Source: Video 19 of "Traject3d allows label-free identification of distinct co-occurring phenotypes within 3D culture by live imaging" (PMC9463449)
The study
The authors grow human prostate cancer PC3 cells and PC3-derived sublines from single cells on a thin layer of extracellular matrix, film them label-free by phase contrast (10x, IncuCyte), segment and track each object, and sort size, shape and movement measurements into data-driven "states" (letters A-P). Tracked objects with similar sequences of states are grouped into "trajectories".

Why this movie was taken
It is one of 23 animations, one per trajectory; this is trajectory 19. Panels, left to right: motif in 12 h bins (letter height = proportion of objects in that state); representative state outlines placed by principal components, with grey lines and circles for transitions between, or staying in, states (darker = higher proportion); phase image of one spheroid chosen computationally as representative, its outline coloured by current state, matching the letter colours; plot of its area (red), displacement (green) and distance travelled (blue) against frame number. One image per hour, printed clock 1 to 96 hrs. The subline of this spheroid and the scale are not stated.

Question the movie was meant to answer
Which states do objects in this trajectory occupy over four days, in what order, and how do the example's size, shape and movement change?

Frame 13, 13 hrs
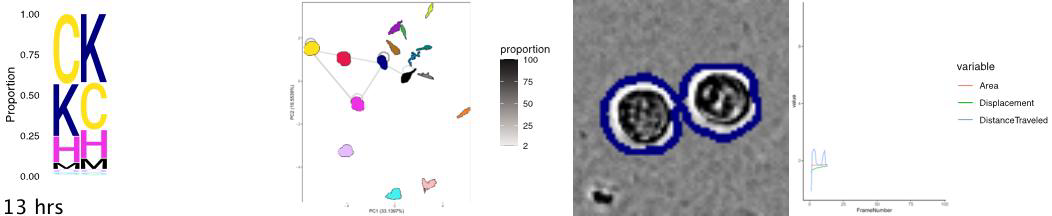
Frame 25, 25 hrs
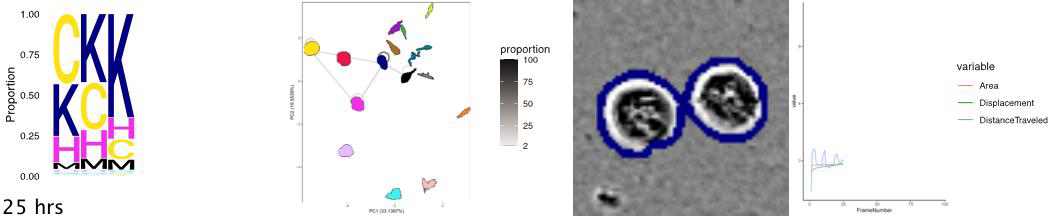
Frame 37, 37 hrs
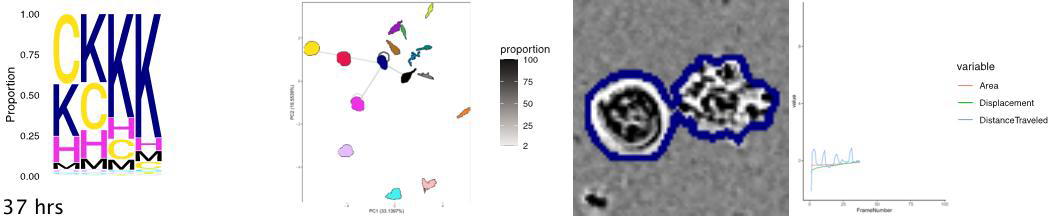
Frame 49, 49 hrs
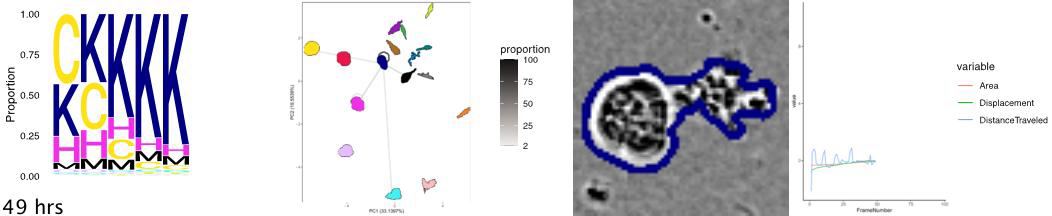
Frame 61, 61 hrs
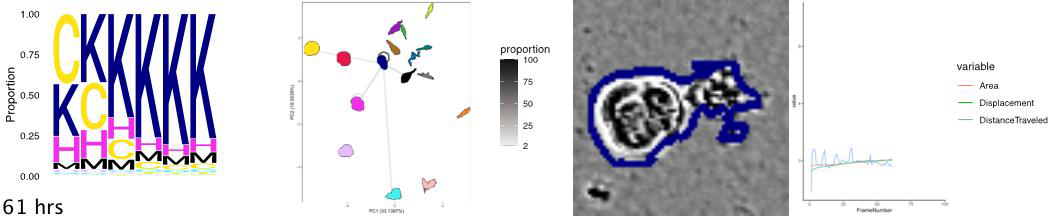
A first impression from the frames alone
Body repeatedly opens into lobes and recompacts within hours. Frames: deep clefts appear at 20 to 22, 36, 52 and 61 hrs and close to a round outline soon after (25, 37, 63 hrs); at 36 to 37 hrs a complete cleft closes within one hour. Cell number does not visibly double with each opening. Inference: division alone does not easily explain so many cycles, so cohesion or cortical tension may fluctuate. PC3 cells lacking alpha-catenin (PMC3554680) could have weak contacts that loosen reversibly. Repeated rounding at division, with compaction, remains an alternative, and the intervals may be irregular.

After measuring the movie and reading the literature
Small cancer cell cluster splits and rounds repeatedly
In a four-day film of prostate cancer cells, one small cluster looks split and then round again about six times in two days; one or two of these look like ordinary division followed by the daughters pressing together, and three later ones may be a cell pair turning over, which one flat image per hour cannot separate from true loosening.

First, what is missing: no test here separates a turning cell pair from one that truly loosens. That needs z-stacks, a nuclear marker and images every few minutes.

The clefts are real. To 42 h I count six openings of the left body (16, 18-22, 28-34, 36, 38 and 42 h) with rounder views between, and three shallower notches later. Between 36 and 37 h its axes go from 82x55 to 66x54 pixels. After about 60 h my segmentation is unreliable.

The openings need not share a cause. The right body is a reference with one opening: round at 19 h, two equal lobes by 21 h, round by 27 h, with a steady axis at 22-27 h. Width grows as length falls (slope -0.48), matching rounding at constant volume (-0.46) and not a rigid pair tilting (-0.03). This looks like a division followed by the daughters pressing together. One of six openings of the left body, at 18-22 h, fits the same slope (-0.56), although its axis jumps by 88 degrees within it. The 16 h opening remains unassigned.

Three openings at 28-38 h are close together for divisions of two cells, so the reader was probably right that division does not explain every cycle. Turning is my leaning: the long axis swings about 95 degrees one way over 31-36 h, in a window chosen after looking, and inner arcs at 35 and 37 h look like a cell beneath another. Several results do not help. The slope there is undecided (-0.21, -0.62 to 0.30). Closed views have 19% less area and 20% less apparent volume, but compaction of touching spheres would give up to 21% and 11%, and the reference body's volume measure itself varies from 123k to 158k. Texture correlation shows no turning, without a positive control. Fluctuating cohesion therefore stays open at about one in four or five; adhesion and tension were not measured.

Bodies that open and close also appear in two of five other movies, where turning was not measured; three were viewed too coarsely to show absence.

Supplementary Fig. 11B shows this spheroid every 12 h, closed at 24, lobed at 36 and closed at 48 h; the passages I read do not discuss it. The nearest paper opened reports looser aggregates in PC3 cells lacking alpha-catenin, not these cycles. Rotation in other epithelial structures is known through citations in a check. What remains is an hourly count in one body and a caution: hourly outlines mix orientation with shape change.

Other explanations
A. The reader's view, reversible loss and regain of cohesion or tension, about 28%. For: the left body reopens by 29 h, about 10 h after its first division, with no visible new doubling; openings (6) outnumber the roughly two volume doublings inferred from area 2165 to 5400-6300; compaction also predicts the area fall; the 29-38 h slope allows it. Against: the one-way axis swing (post hoc). Alpha-catenin, adhesion and tension were not measured and the subline is unstated. B. Division at every opening, about 10%: plausible at 18-22 h and for three lobes at 42 h; 28-34, 36 and 38 h are close together for divisions of two cells (inference). C. Focus or segmentation artefact, about 7%: clefts are in the raw phase image and debris stays visible, but cleft depth may depend on focus and no z-stack exists. D. Disturbance by the right body, which breaks up at 29 h as the left reopens, about 5%: one coincidence.

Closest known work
Nearest opened: PMC3554680 (opened in part): PC3 cells lack alpha-catenin, form looser aggregates than cells given it back, and move as clusters in 3D Matrigel; no passage returned reports hourly opening and closing. PMC4686989 (opened in part): a model paper that cites rotation of mammary acini (Tanner 2012, Wang 2013) and MDCK aggregates (Marmaras 2010); those were not opened, so turning as a known process rests on its citations. PMC9463449 (source, opened in part): same object at 12 h steps. PMC9943890 (search result only): rotating T84 colonies on a flat surface. Left as new: only the hourly cycle count in one PC3-lineage body, and possible turning of it.

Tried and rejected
Slope test at 29-38 and 42-51 h: undecided. Angular texture correlation, consecutive vs distant pairs: 0.33 vs 0.28 (13-28 h), 0.28 vs 0.31 (29-44), 0.26 vs 0.28 (45-70), 0.32 vs 0.29 (71-95), sd about 0.08; no signal and no positive control, so it counts neither way. My first draft treated the 20% apparent volume fall as evidence against compaction; it is weakened by the 11% that compaction predicts and by the noise in the reference body. Notches after 60 h rest on the eye. First montage used the wrong crop. Searches for doublet and prostate spheroid rotation gave no direct match. Not possible here: nuclear marker, z-stack, faster imaging, adhesion perturbation.

